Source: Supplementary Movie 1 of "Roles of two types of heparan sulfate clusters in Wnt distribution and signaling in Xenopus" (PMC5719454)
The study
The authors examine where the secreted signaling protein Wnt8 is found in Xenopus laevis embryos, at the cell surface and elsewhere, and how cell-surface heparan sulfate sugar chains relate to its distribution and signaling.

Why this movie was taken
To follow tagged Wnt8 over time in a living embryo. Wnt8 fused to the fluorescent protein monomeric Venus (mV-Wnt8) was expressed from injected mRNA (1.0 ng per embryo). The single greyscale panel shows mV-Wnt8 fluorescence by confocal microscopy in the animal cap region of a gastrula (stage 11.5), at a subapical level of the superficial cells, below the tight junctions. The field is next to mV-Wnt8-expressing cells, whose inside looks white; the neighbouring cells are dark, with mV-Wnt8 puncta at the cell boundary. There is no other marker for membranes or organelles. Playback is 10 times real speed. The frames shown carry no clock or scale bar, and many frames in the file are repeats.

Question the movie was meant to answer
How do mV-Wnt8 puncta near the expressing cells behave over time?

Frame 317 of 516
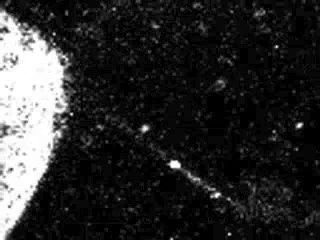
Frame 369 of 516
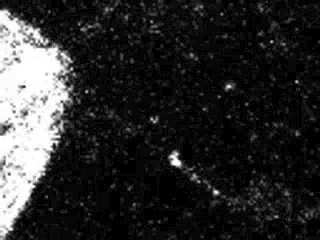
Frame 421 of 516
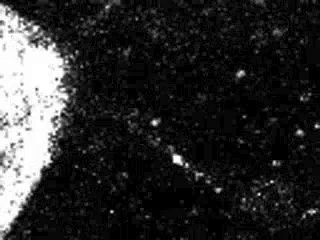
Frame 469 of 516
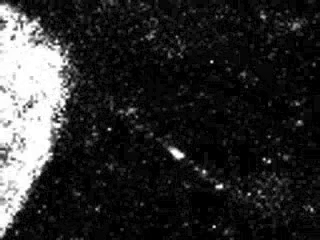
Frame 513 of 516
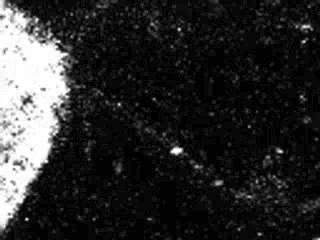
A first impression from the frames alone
Part of a long-lived Wnt8 cluster buds off, moves away and leaves a persistent core. Seen: the punctum is compact until it gains a lobe by about 365-369. The lobe weakens and returns (389-401), stands clear at about 409-412, and a spot then lies obliquely away from the boundary by 421, while the core stays in place. No punctum is seen arriving beforehand. Inference: the receiving cell takes in a portion of a stable platform rather than the whole cluster, after a neck stage of roughly 18 s on the title-card timing. Established: Wnt8 gathers on heparan sulfate clusters that can be internalised with it. The unusual part is partial removal from a durable site.

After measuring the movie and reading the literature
Wnt8 bud leaves cluster: already the paper's Figure 7a
In one event in one frog embryo movie, a small spot of Wnt8 sits beside a bright cluster between two cells for about 17 seconds and moves off while the cluster stays, which the source paper itself shows and calls budding and internalization.

The event is real, but it is the event for which the authors published the movie, and it is a single case. The tests that would show budding were not met: the core does not measurably dim when the lobe appears or when it leaves, on a clipped display, and scission and entry cannot be tested without a membrane marker, z-stack or quench.

What is seen (1 of 1 event). The movie holds 99 images at about 1.5 s. The brightest Wnt8 punctum on the boundary is compact until frame 361. At frame 365 a lobe appears on the side of the upper receiving cell. It exceeds threshold in 11 of 12 images to frame 409 (12 of 12 with a robust baseline) and is gone at frame 413. A spot then steps away, from about 1.2 to 3.9 µm, by frame 429. The same chain criteria find 0 of 263 chance cases in the cell interior. The core stays in all 99 images.

What it means. Partial endocytic removal from a lasting cluster is still the best reading (about 0.58), on geometry and on what is known of Wnt8 uptake. The main rival (about 0.32) is a carrier that comes in from another plane, rests on the cluster and leaves. It gains from two measurements: the lobe is brightest in its first image, and core intensity is unchanged at both steps. Another punctum sat near the freed spot's later resting place until frame 389. It coexisted with the lobe, so it is not the lobe at onset, but the frame 421 still alone proves little.

Source and literature. Fig. 7a marks the lasting punctum in yellow and the budding, then internalized punctum in cyan at 3, 18, 24 and 27 s, and the movie description says the same. Other live mV-Wnt8 figures are stills. The partial removal the first reader thought unusual was reported in zebrafish in 2014: only fragments were internalized and the main part remained attached to the membrane, n = 65 events in 165 cells. Nothing beyond the details of this one case is left as new.

A caution about the figure. A spot at the place of the 27 s arrow is already detected in frames 425 and 429, while the freed spot is still elsewhere. The published track may switch objects in its last step; a true jump is not excluded, since an earlier step was as long.

Verdict: observation confirmed, entry and mechanism untested, already in the source paper, low interest.

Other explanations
(1) A vesicle or surface punctum from another focal plane or the receiving cell rests against the cluster for about 17 s and leaves. For: full brightness within one image, no core loss at either step; 13 of 117 bright spot detections inside the receiving cell (detections, not linked tracks) also have no spot nearby in the previous image. Against: it must land exactly at the brightest cluster and stay for 12 images; no approach is seen. About 0.32.
(2) The departing spot is P2, which came to the core after f389 and returned. For: P2's site is empty f393-417 and a spot is back within about 6 px at f421-429. Against: lobe and P2 are seen together f365-389; no transit towards the core is detected. About 0.06; P2 joining the lobe unseen stays possible.
(3) Movement along the surface or a thin protrusion rather than entry. Untested; about 0.1, overlapping with (1).
(4) Noise, compression or drift. Against: control boxes and ring, core-registered images, 0 of 263 chance chains. About 0.01.
Note: the 'sustained spot beside the boundary' is not unique in itself: the same test along the boundary finds long runs (16 and 11 images) at P2's site and short runs (5-6 images) at two lower-side sites.

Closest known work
PMC5719454 (source, opened): same event, same interpretation; nothing left as new in the finding itself.
PMC4163645 Hagemann 2014 (opened), nearest other paper: live zebrafish, Wnt8 internalized together with Dvl2; 'only fragments of the signalosome were internalized, whereas the main part remained attached to the membrane' (n = 65 events in 165 cells). Same: partial removal from a persisting Wnt8 cluster. Differs: zebrafish, Dvl2/Ap2mu2 co-expressed, membrane marker. Left over: only the second-scale course of this one Xenopus event, which Fig. 7a also displays.
PMC8139832 (opened): Xenopus Wnt8 puncta persist 30 min; recordings with vesicular incorporation were excluded.
PMC7371957 (opened): review, N-sulfo HS clusters internalized.
PMC3888416, PMC4196911 (opened): live Wnt8a and Wnt5a puncta; no partial budding in the passages read.
PMC2731173, PMC5511353 (abstracts only): clathrin plaques as a general precedent.

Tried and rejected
Core dimming as proof of budding: rejected; no change at onset or departure (rank 45 of 91), and the late decline is shared by boundary and expressing cell. Gradual growth of the bud: not supported. P2 as the lobe from its start: rejected, both visible f365-389. Chance chain of noise spots: 0 of 263. Noise or drift: rejected. Uniqueness of a lasting spot beside the boundary: not claimed, because P2's site gives longer runs. Tracking the freed spot beyond f429: not secure; the spot at (-45,-47) in f433, matching the 27 s cyan arrow, is already detected at (-47,-46) in f425 and (-48,-44) in f429 while the freed spot is still at (-24,-37) and (-27,-39). The step to f433 (about 20 px) is no larger than the earlier f409-413 step (about 19 px), so a real jump is not excluded.

